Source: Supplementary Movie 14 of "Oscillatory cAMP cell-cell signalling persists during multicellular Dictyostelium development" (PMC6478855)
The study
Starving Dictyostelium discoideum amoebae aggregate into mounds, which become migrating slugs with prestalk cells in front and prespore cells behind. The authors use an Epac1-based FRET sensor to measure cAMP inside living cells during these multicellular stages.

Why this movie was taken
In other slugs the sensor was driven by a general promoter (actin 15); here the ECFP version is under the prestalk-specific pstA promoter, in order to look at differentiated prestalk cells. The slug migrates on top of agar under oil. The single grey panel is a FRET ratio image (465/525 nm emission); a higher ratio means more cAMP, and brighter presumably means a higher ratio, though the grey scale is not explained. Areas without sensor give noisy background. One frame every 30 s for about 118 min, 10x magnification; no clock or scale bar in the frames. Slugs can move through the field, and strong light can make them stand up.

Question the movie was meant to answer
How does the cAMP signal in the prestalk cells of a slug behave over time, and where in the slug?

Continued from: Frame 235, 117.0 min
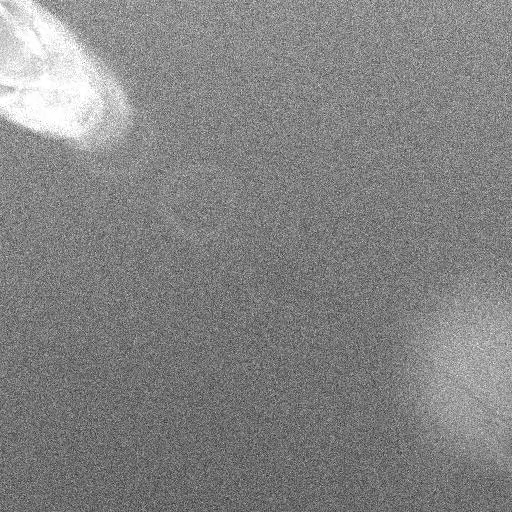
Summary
A Dictyostelium slug crawls by its cells pulling together inside a slime sheath. Adenylyl cyclase makes cAMP and phosphodiesterases remove it; here Epac1 under pstA reports it in prestalk cells. The slug moves tip first throughout. The ratio in its front, probably the sensor-rich prestalk zone, falls and recovers repeatedly: falls begin at about 2, 13.5, 20, 30 and 36 min, with a much weaker one at about 40.5 min. Each starts near the tip and spreads backward while the cells move forward.

These pulses ride on a slow rise that brings much of the zone to the top of the grey scale by about 54 min, as the tip leaves view. The darker tissue behind travels with the slug, so its boundary probably separates cell populations. It also becomes steadily paler, most clearly from 16 to 40 min and after 60 min, so the slow rise is probably at least partly sensor drift, such as acceptor bleaching. The tail retracts at 64 to 69.5 min, and faint outlines, probably sheath, trail it from about 82.5 min.

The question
The movie answers this for about the first 40 min. Prestalk cAMP probably oscillates: the intervals between falls vary from about 6 to 11 min, each recovery is usually slower than the fall, and the fall takes roughly 0.8 to 1.6 min to pass from near the tip to the rear of the zone. It often weakens on the way. The backward order fits relay from the tip. Blank agar, the rim and the tissue behind do not dip with the zone, and a companion slug with the sensor under the general promoter (Supplementary Movie 13) also shows repeated falls in its front, so a focus effect is unlikely, though not excluded. A study with another cAMP sensor found no oscillations in 24 migrating slugs watched for 20 min (PMC6345914), so conditions or the sensor may matter. The pulses are easy to miss by eye because the underlying rise hides them. The rise itself is not secure evidence for increasing cAMP. After about 45 min, shrinking pulses, saturation and the departing tip leave the dynamics unreadable, and no coherent pulse was found in the sensor-poor rear.

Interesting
The extreme tip has the lowest ratio in the prestalk zone, yet it leads the falls. It may act as a pacemaker with a lower mean cAMP, or its level may look low because it is lifted out of focus. I am fairly confident of the timing, less so of the level. Confocal imaging with a cAMP-insensitive Epac control would separate these.

Falls are spaced unevenly, roughly alternating long and short, and become small after 36 min. The rear may miss some pulses, or the pacemaker may be changing. Five clear falls are too few to decide; longer tracking of a slug kept in the field would test it.

A patchy, bright population persists behind the dark core, clearest from 75 to 117 min. It could be rear-guard or anterior-like cells, but very few anterior-like cells use the pstA promoter region (PMC2845816). I am moderately sure that it is a distinct population, but unsure of its identity or cAMP. Prestalk and prespore reporters, imaged with the sensor, would test this.

The outline behind the tail advances in hops and then stops, with a ring left behind by 115 min. Rear cells may drag and release sheath in steps. The uneven movement is clear, but stepwise release is a guess. Labelled sheath cellulose and tracked rear cells would test it.

